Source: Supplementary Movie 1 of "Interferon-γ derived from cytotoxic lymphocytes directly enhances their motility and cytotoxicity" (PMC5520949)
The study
The authors graft mouse ear skin whose keratinocytes express the foreign protein ovalbumin (OVA) onto other mice, and test what the cytokine interferon-gamma does in killer (CD8) T cells, in grafts and in culture.

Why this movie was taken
It is the intravital example from B6 recipients, which can make interferon-gamma; a companion movie shows recipients lacking it. The frame label says only "OVa grafts", so the recipient is taken from the caption and file order. Mice received EGFP-labelled, OVA-specific OT-1 CD8 T cells (green) before grafting. At day 19 the graft periphery was imaged by two-photon microscopy in the anaesthetised mouse. Left: green cells. Right: same field with software tracks, coloured cyan to magenta; the matching figure codes average speed, but the bar here has no numbers. Methods give one image per 60 s for 15-30 min; the clock runs from 0:00:00 to 0:00:23, units not stated. Scale bar 50 µm.

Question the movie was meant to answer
How do the transferred T cells behave in the tissue at the graft edge, and do they differ from one another?

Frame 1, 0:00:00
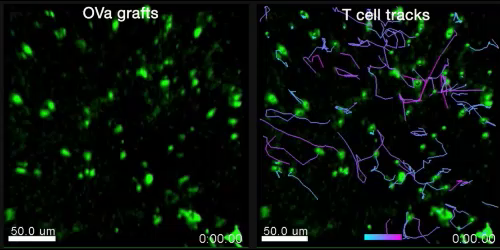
Effector CD8 T cells have populated the edge of the skin graft by day 19, the border where they could meet graft keratinocytes and host cells carrying graft antigen. OT-1 cells share one T cell receptor, which recognises an OVA peptide on the MHC class I molecule H-2Kb. After priming, such cells normally leave the blood and crawl through tissue by actin-driven amoeboid movement. They slow or stop when chemokines, adhesion or antigen hold them, and can then kill or secrete interferon-gamma. Here the recipient can make that cytokine, so the movie probes how the T cells search or settle when it is available.

EGFP marks several dozen of these cells, mostly scattered singly, with a few close pairs and larger bright clumps near the lower right corner. Some bodies are rounded and others elongated, which hints at a mix of paused and crawling cells, though one frame cannot prove it. The overlaid tracks already summarise the recording: some are tight tangles, others long or nearly straight paths, so motility appears uneven across the population. Keratinocytes, antigen-presenting cells and vessels are unlabelled, so what each T cell touches is unknown, and the faint specks may be out-of-focus cells, debris or autofluorescence.

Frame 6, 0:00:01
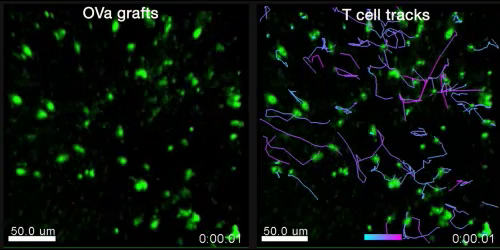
The OT-1 cells behave differently from one another within a single time step, which supports the mixed motility suggested by the tracks. A compact trio left of centre and several rounded cells nearby hardly move. Just above the trio, two elongated cells appear to shift about 5-12 µm, and because the trio holds still, tissue drift cannot explain this. If one clock tick is one 60 s image, the faster cell is moving at roughly 10 µm/min, a brisk crawl for a T cell, probably driven by actin flow and contractility.

Below centre, the brightest cell appears to have moved about 10 µm against its smaller neighbour, and they now form one two-lobed body. This could be brief contact or just overlap in depth. A bright cell in the upper right has faded sharply and others have appeared, probably by crossing the imaged depth. The stationary cells may be held by antigen or adhesion, but their partners are unlabelled and one step cannot separate arrest from a short pause.

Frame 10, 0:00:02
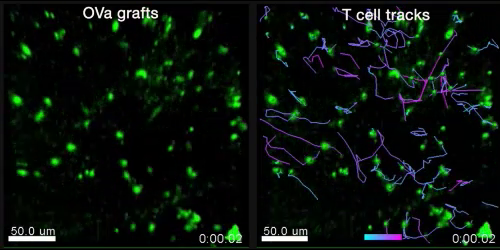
The OT-1 cells now show some persistence: the movers keep moving and the settled cells stay put. The two cells above the trio have each crawled about 9 µm further in nearly parallel directions, again roughly 10 µm/min if a tick is one minute. Both have also become rounder, as expected if crawling T cells alternate between stretching and contracting. Their parallel paths could follow a shared collagen or vessel guide, but those structures are unlabelled. The trio still holds its place, which makes a momentary pause less likely, though two steps cannot show antigen-driven arrest.

The two-lobed body below centre has come apart into a bright rounded cell and a dimmer elongated one, about 20 µm apart with a faint strand between them. The strand may be a trailing uropod or a chance overlap. Their quick separation argues against a stable contact, but not against overlap in depth. Division is unlikely, since two separate cells were seen there at the start.

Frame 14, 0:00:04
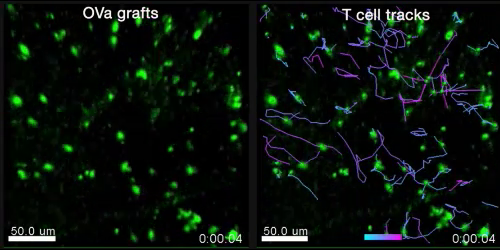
The OT-1 cells continue to divide between crawling and holding still, but the crawlers are now adjusting speed and direction individually. Of the two cells above the trio, one has slowed to about 4 µm in this step while the other still covers about 9 µm, which weakens the idea of a shared guide. Two cells farther up the left side have moved apart, about 6 and 10 µm along diverging paths, and the faster one has re-angled its body, probably by remaking its actin-rich front. The trio and several nearby cells stay in place, so drift is not responsible.

Below centre, the bright rounded cell holds while its elongated neighbour is no longer distinct. That neighbour has probably joined the cell above it, which now looks larger, or left the imaged depth. A cell newly bright near the top probably entered that depth.

The clock skipped 0:00:03 across a single image change, so a tick is not exactly one image and earlier speeds are approximate.

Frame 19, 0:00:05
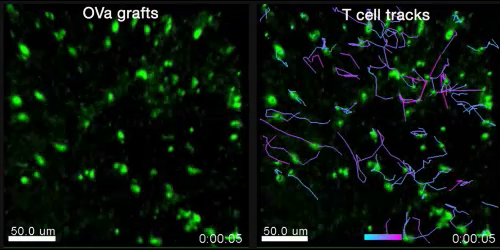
Four crawling OT-1 cells on the left side now advance together toward the left edge of the field, which partly revives the idea of a shared guide or cue that I weakened last time. The two above the trio cover about 8 and 11 µm, so the one that had slowed has sped up again. That makes its slow step look like a brief hesitation. The two farther up cover about 11 and 5 µm; the lower of them is again the faster, as in the last step, so each is keeping its own pace. Probably all four follow tissue fibres or a chemokine source, but neither is labelled, and four cells could align by chance.

The trio and two large cells near the left edge stay put, so crawlers pass through the same tissue that holds others still. This favours local contacts or cell state over a uniform barrier.

Below centre, the enlarged cell now resolves into two touching bodies, consistent with the neighbour having joined it, although depth overlap remains possible.

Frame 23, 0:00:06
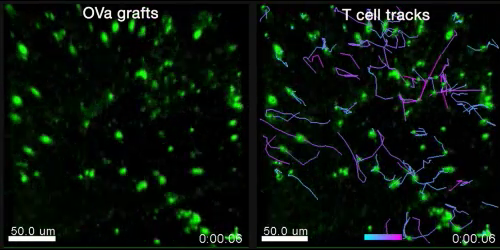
The OT-1 cells keep their split behaviour, and two crawlers have sped up. The pair above the trio each cover about 17-18 µm toward the left edge of the field, up from 8 and 11 µm, and stay nearly parallel. The two cells farther up move only about 7 µm each. An unevenly long step could inflate the first pair's speed, but the others did not lengthen theirs. The lower pair may therefore be following a locally easier path, such as a fibre bundle, or responding to a local cue; neither is visible. The trio remains fixed.

Below centre, the two touching bodies are now one, with a faint spot about 12 µm from where the smaller sat. It has probably crawled off and out of the imaged depth, so if they did touch, the contact was brief. Nearby, the brightest cell, which held still at 0:00:04, shifts about 8 µm and elongates, so at least some halts are pauses rather than lasting arrest.

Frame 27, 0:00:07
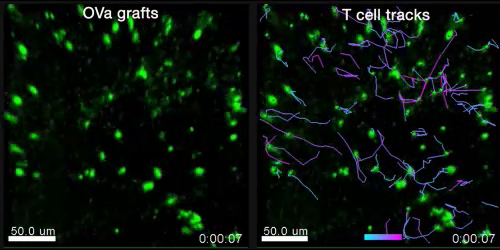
The fast OT-1 crawlers keep their heading, so the last burst was part of a sustained run. The pair above the trio each cover about 13 µm more toward the left edge of the field, slower than before but still twice the roughly 4-6 µm of the two cells farther up. The leader stretches along its path, as an actin-driven crawler would, while the follower looks smaller and dimmer, probably because it is tilting out of the imaged depth.

Crawling is not all in one direction. Below centre, the brightest cell moves about 7 µm rightward while its neighbour moves about 8 µm up and leftward, so they draw closer. A single field-wide cue is therefore unlikely to steer every cell; local guides or individual search fit better. Right of the trio, a cell brightens near an earlier faint spot and has probably risen into the imaged depth. The trio still holds, consistent with firm local retention, whose cause remains unlabelled.

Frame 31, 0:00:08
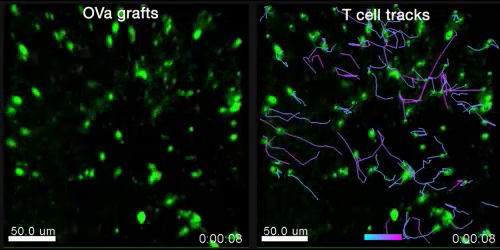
The OT-1 cells keep meeting and parting as they crawl. Below centre, the two cells that were closing on each other now form one irregular, multi-lobed body, which probably means one has moved against the other. No target cell is labelled, so this may be a chance collision, shared attraction to an unseen partner or overlap in depth.

About 40 µm away, a large, bright, rounded cell has appeared where no bright cell lay before. It probably rose into the imaged depth. The brightest cell of the converging pair could instead have jumped there, but that would take more than 30 µm in one step, and no displayed track links the two sites.

On the left, the leading crawler has rounded up and turned, moving about 8 µm along the edge of the field, while its follower advances about 11 µm and remains visible. Their paths now diverge, so a shared guide would not bind them tightly. The trio stays fixed, so local retention persists beside this traffic.

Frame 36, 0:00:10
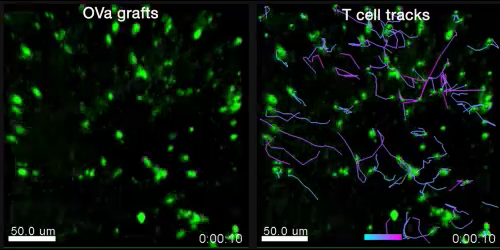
The OT-1 cells again part soon after meeting, so the encounter below centre looks transient. The multi-lobed body has opened into an elongated cell, which has backed about 7 µm up and leftward, and a larger body about 6 µm rightward, with a faint strand between them. A trailing uropod could still tether them, though overlap in depth can't be excluded. With both members of the pair apparently still there, the large rounded cell below them is less likely to be one that jumped. That cell now holds its position, so it may have paused after rising into the imaged depth.

At the left edge, the two long-distance crawlers slow to roughly 5-7 µm and draw closer together, so the divergence I described was brief. The slowdown could reflect turning, local adhesion or movement in depth. A dim cell right of centre brightens nearly in place, probably by moving vertically. The trio remains fixed, extending its local retention.

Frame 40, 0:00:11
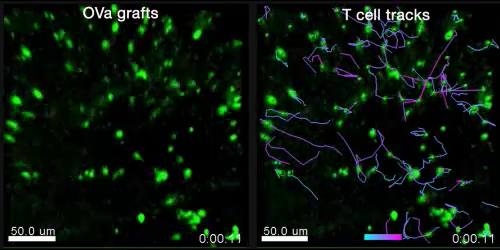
The OT-1 cells keep searching locally, and some crawlers now turn back instead of holding one heading. Near the left edge, a cell lying against a large, rounded and stationary one moves about 13 µm inward and stretches along its path. It is probably one of the earlier leftward crawlers, and a displayed track folds back at this spot. Reversal so close to a stationary neighbour argues against steady attraction toward that edge. Of the two long-distance crawlers, one moves about 8 µm away while the other barely shifts, so their approach was also short-lived.

Below centre, the elongated cell moves about 12 µm farther up and leftward. Its larger partner holds, the strand between them is gone and the gap is now about 30 µm. A lasting conjugate is unlikely, and any uropod tether has probably released.

The trio remains fixed even as another cell moves about 10 µm to lie beside it. The large rounded cell lower down also stays, but looks smaller, perhaps sinking out of the imaged depth.

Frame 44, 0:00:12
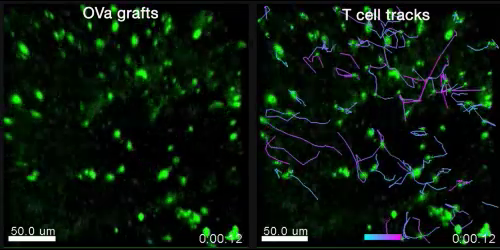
The OT-1 cells hold their recent headings for another step, so the latest turns and partings look like sustained choices of direction. Near the left edge, the cell that reversed crawls another 7-9 µm inward. Below centre, the elongated cell that left its larger partner covers about 14 µm more up and leftward, widening the gap to nearly 50 µm and bringing it toward a rounded cell that has barely moved. These runs probably reflect stable front-rear polarity, perhaps helped by unlabelled fibres.

The larger partner stays but elongates, probably repolarising without yet leaving. The trio keeps its place, but its right-hand member now looks about half as large again. A crawler has probably moved against it or over it in depth, most likely the one that had just come up beside the trio. Two other bodies lie just to the right, one probably that arrival or a fresh one, so identities here are uncertain and it is not clear whether the arrival has stopped or moved on. At the left edge, another cell shrinks and dims, probably leaving the imaged depth; its fading is not evidence of death.

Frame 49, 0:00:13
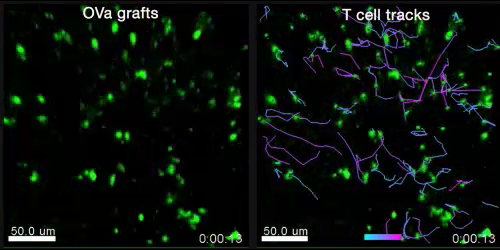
The OT-1 cells keep meeting in passing, and a paused cell is crawling again. Below centre, the elongated cell moves another 10 µm or so upward and now lies beside the rounded cell it was approaching, their centres about 9 µm apart. The rounded cell shifts only 2-3 µm, so one cell did nearly all the travelling. Its heading could reflect chance, a shared path or an unlabelled partner that both cells sense; one step cannot show whether it will stop.

The larger partner it left is no longer in place. A smaller body appears about 10 µm up and rightward, along the axis of its earlier elongation. This is probably the same cell, which would support repolarisation before departure, although its old site keeps a faint remnant and cells may have been swapped.

Near the left edge, the reversed crawler continues inward about 7 µm. The trio still holds and its right-hand member stays enlarged, as if a crawler were resting against it. Faint signal drops across the whole field, so dimming alone does not show that a cell has left.

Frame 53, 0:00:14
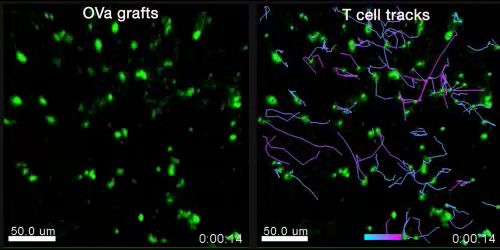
The OT-1 cell that had been travelling up and leftward slows as it meets the rounded cell in its path. It moves only about 5 µm, half its last step, while the rounded cell barely shifts, so the two now touch or overlap in depth. Slowing on contact fits adhesion, crowding or an unlabelled partner between them, but earlier pairs parted within a step or two.

Near the top of the left edge, another OT-1 cell sets off after lingering there since the start. Its main body moves about 8 µm, onto the site of a dim patch that lay against its lower end. The patch could have been an actin-driven front that the body has now filled. It has kept nearly the same site since 0:00:00, however, so a separate dim cell or fixed structure that the crawler now covers is more likely.

The reversed crawler continues inward about 9 µm. The large cell near the left edge and the trio hold, ruling out drift, and the trio's right-hand member is shrinking back toward its earlier size. Several cells reappear or brighten in the upper half although faint signal stays low across the field, so they have probably entered the imaged depth.

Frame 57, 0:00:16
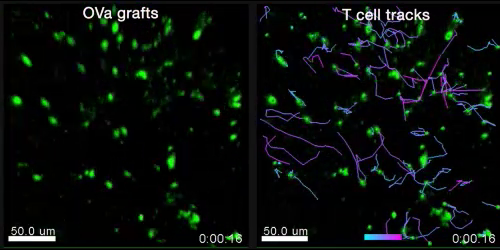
The OT-1 cell that slowed at its encounter has now stopped beside the rounded cell. Both shift only a few micrometres, and their centres have stayed about 7-9 µm apart for three images. That is slightly longer than the earlier meetings, which makes a passing collision less likely. Adhesion or antigen on an unlabelled neighbour could hold them, but stacking in depth remains possible.

Elsewhere crawling continues. Right of and below them, a bright body moves about 8 µm upward to where a dimmer lobe lay, leaving one larger oval. Either a single cell pulled its rear toward its front, or two cells now overlap. In the upper half, a cell moves about 10 µm up and leftward while its bright neighbour stays put, so local tissue drift is not responsible.

The reversed crawler slows to about 3 µm. The trio holds and its right-hand member is back to its earlier size, so whatever lay against it has probably left in depth, after about three images. An elongated body on the right gives way to dimmer, separate patches, more likely cells parting or changing depth than fragmentation from death.

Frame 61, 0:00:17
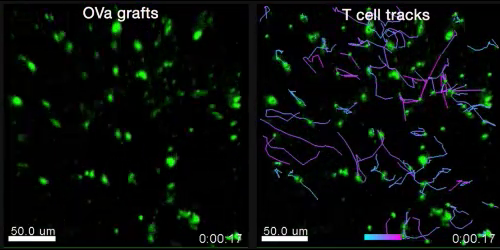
The OT-1 pair that had stopped side by side is now coming apart, so that meeting was a pause of a few images, not lasting arrest. One cell shifts about 7 µm down and rightward, the other only 2-3 µm, and a clear gap opens with their centres about 11 µm apart. The mover is probably the late arrival heading back the way it came, though the two could have swapped identities. Release this soon fits brief adhesion or sampling of an unlabelled neighbour better than a stable antigen-driven synapse.

The cell near the top of the left edge crawls another 8-9 µm the same way. It uncovers dim material at the very site where the dim patch lay before it passed. A separate dim cell or fixed structure that the crawler has gone over explains this better than a lagging uropod, which should travel with its cell. Lower left, a cell that had barely moved advances about 8 µm, so it too was only pausing. The trio still holds between these movers.

Below centre, the large oval shortens into a rounder body, as expected if its rear has contracted, although an overlapping cell could have moved off.

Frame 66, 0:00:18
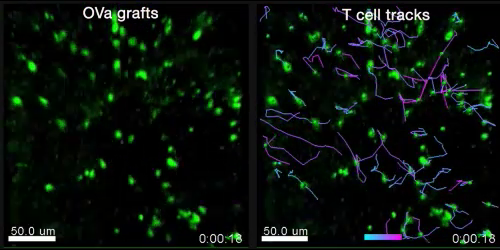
The OT-1 cells keep converting pauses into runs, and one now speeds past the stationary trio. The cell just right of the trio crawls about 16 µm upward after several images of shorter steps of about 3-7 µm close to the three, and a displayed track follows this path. The trio itself does not shift. Lying near the trio therefore slowed this cell only for a while, if at all, so whatever holds the three probably acts by direct contact or within the bodies themselves.

The pair that had been coming apart separates further, from about 11 to 15 µm between centres. One cell stays while the other moves off and looks smaller, probably leaving the imaged depth, which strengthens the case for brief contact. The lower-left cell adds about 9 µm to its recent advance, so its release from pausing was real. The reversed crawler regains speed, moving about 6 µm inward as it rounds up.

Faint signal and streaking rise across much of the field, so the extra cells in the upper half need not be new arrivals.

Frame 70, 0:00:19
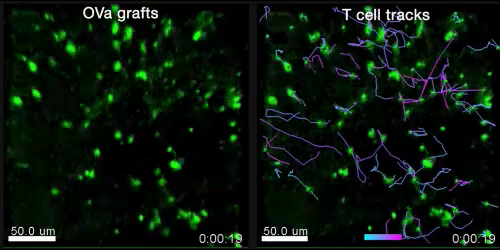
The OT-1 cells keep both habits: active crawlers carry on their runs while held cells stay put. The cell that sped past the trio covers another 13 µm or so upward, and the lower-left cell about 8 µm, so both releases have become sustained runs. The reversed crawler advances roughly 7 µm inward and stretches along its path. Near the left edge, another cell moves about 11 µm toward the large stationary one, which does not shift; drift cannot explain that.

The pair below the reversed crawler stops separating, with centres still about 15 µm apart. The smaller member remains visible, so it has not left the imaged depth as I suggested. Because both now pause without touching, direct contact between them isn't needed to hold them.

In the upper left, two cells about 14 µm apart give way to one larger, brighter body. They may have converged, or one may have left the imaged depth as the other came into focus; T cell fusion is very unlikely.

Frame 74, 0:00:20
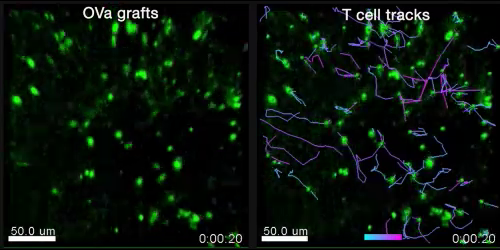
The OT-1 cells continue to show individual stop-and-go movement, with one run persisting as another slows. The cell that passed the trio covers about 13 µm more, now up and leftward, so it keeps its polarity while turning. The reversed crawler moves another 6-7 µm inward toward a cell that stays put. Near the left edge, the cell approaching the large stationary neighbour slows to about 3-4 µm and stops closing in, still roughly 20 µm away. That halt therefore needs no direct contact between them; an unlabelled partner, local matrix or an intrinsic pause could explain it.

Below the reversed crawler, the smaller member of the separated pair moves about 7 µm downward, so its pause was brief. In the upper left, the bright combined body gives way to dimmer, adjoining lobes, which fits overlapping cells parting or changing depth better than fusion. Faint signal falls field-wide, so dimming is weak evidence of departure. The trio's two brighter cells hold; the third is barely visible.

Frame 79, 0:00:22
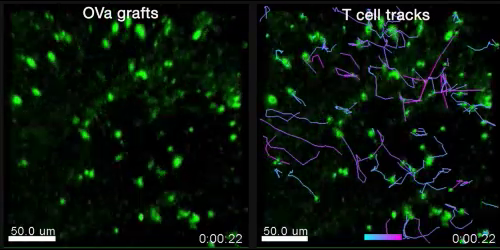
The OT-1 cells keep crawling beside held neighbours, and another run leads to a close approach. The cell that passed the trio slows to about 9-10 µm as it moves up and leftward, ending about 12 µm from the stationary cell the reversed crawler is nearing. Faint material links the two, perhaps an extension or depth overlap. The reversed crawler itself slows to about 5 µm. Three cells within about 20 µm could share an unlabelled partner, but their paths may simply cross.

The lower-left cell, which had barely moved at 0:00:20, sets off again, covering about 13 µm along its displayed track. The smaller member of the separated pair appears to have gone about 16 µm downward, leaving its neighbour in place. The clock skips 0:00:21, but it has skipped one tick at every fifth image, as expected if evenly spaced images are about 1.2 ticks apart, so these steps need not span a longer interval. The halted cell near the left edge and its large neighbour barely move. The trio's third cell is clear again, so its dimness was not departure. In the upper left, a dim cell brightens almost in place, probably rising into the imaged depth.

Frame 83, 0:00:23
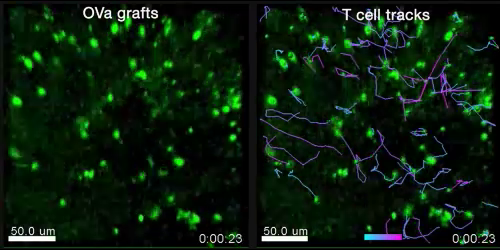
The OT-1 cells still trade pauses for runs, and one long run now ends in a cluster. The cell that passed the trio shifts no more than 1-2 µm, and the reversed crawler moves about 5 µm to lie against the stationary cell beside it. Three cells now touch or overlap in depth, though faint signal also jumps across the whole field and may exaggerate how closely they meet. A shared unlabelled partner or local adhesion could have stopped the runner, but earlier pairs parted within a few images.

Other cells set off. The smaller member of the separated pair covers about 17 µm leftward, and two cells in the upper left move about 13-15 µm. The cell halted near its large neighbour backs away about 5 µm, so that approach led to no contact. The trio and the large cell hold still, ruling out drift.

Over the clip, roaming cells share this graft edge with bodies that stay fixed, and some cells switch between crawling and pausing. The movie alone cannot show what interferon-gamma contributes, or any killing.

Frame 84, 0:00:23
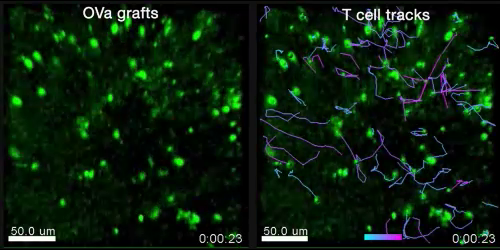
The OT-1 cells show no further movement here. The clock still reads 0:00:23, every cell keeps its place and shape, and only the faint background differs, so this is effectively the same moment. The stillness is not arrest, and it does not show whether the three-cell cluster beside the reversed crawler will last.

The finished tracks do support two histories I pieced together step by step. One path loops back from the left edge and ends at the cluster, as expected for the reversed crawler, and another runs from beside the trio to the cluster's lower cell, matching the fast runner. The trio, the large cell near the left edge and most other fixed bodies carry no visible path. They have kept nearly the same place and shape since 0:00:00, apart from passing overlaps, whereas a living T cell held by antigen or adhesion usually keeps changing shape. Some may therefore be dead cells or autofluorescent material. If they are live OT-1 cells, the displayed tracks make the population look more mobile than it is. What holds the live ones, antigen, adhesion or their own state, remains unresolved.

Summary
Green OT-1 effector CD8 T cells at this day-19 graft edge share one receptor for OVA peptide, yet they do not behave alike. Many crawl, probably by actin-driven extension of the front and contraction of the rear, and they stretch, round up and turn as they go. Roughly 20 bodies, about a third of those visible, stay within a few micrometres from 0:00:00 to 0:00:23, among them a trio and a large cell near the left edge. Neighbours crawl past them, so drift is not responsible. Two crawlers run in parallel toward the left edge, covering up to about 18 µm in one step at 0:00:06. Another cell turns back between 0:00:08 and 0:00:11 and travels inward to the end. Below centre, pairs meet and part (0:00:08-0:00:11; 0:00:13-0:00:18). A cell beside the trio departs at 0:00:18, runs upward, and stops in a three-cell cluster at 0:00:23. Images are evenly spaced, about 1.2 ticks apart; if each is the stated 60 s, crawlers often cover 5-15 µm/min. Targets are unlabelled, so neither antigen contact nor killing is seen.

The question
The transferred cells do differ from one another. Some travel tens of micrometres, such as the parallel runners (0:00:05-0:00:07) and the returning cell (0:00:11-0:00:23). Some switch state, pausing at 0:00:16 or setting off at 0:00:17-0:00:18. Others appear not to move at all (compare 0:00:00, 0:00:12 and 0:00:23), but these fixed bodies keep nearly the same shape and carry no displayed tracks, so they may include dead cells or autofluorescent material as well as retained T cells. How the cells behave at the edge is answered only partly: the movie does not show what holds or guides them. The caption says the graft was almost completely rejected by this day, so little antigen may remain, which would favour roaming and short meetings. The movie cannot show what interferon-gamma contributes. In the companion example, from recipients lacking the cytokine, bodies that move and bodies that hold also coexist, so that mixture need not depend on recipient interferon-gamma; one example of each, displayed differently, cannot measure a difference in speed.

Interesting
1. The returning cell began close to another cell, about 30 µm inward of the large cell near the left edge. It reached the edge by 0:00:07, turned, and ended about 40 µm farther inward than where it started. It could be patrolling a fibre or vessel corridor. Confidence is moderate to high for the loop and low for the guide. Test with second-harmonic collagen imaging and a vessel dye.

2. Fixed bodies sit within micrometres of roamers. One crawler seems to rest against the trio for about three images (0:00:12-0:00:14), and another lingers nearby before running off at 0:00:18. Local contact or cell state could hold the fixed bodies if they are live T cells. Confidence is high for the coexistence and low for the cause and for their identity. Test with a second emission channel for autofluorescence and a death dye, then labelled keratinocytes and antigen-presenting cells, a calcium reporter, MHC class I blockade and OVA-negative grafts.

3. T cells repeatedly approach, pause and part within a few images, and one cluster forms at the end. They could share unseen partners, or simply cross paths. Confidence is low because bodies may overlap in depth. Test with faster three-dimensional imaging, two-colour T cells and comparison with randomised tracks.

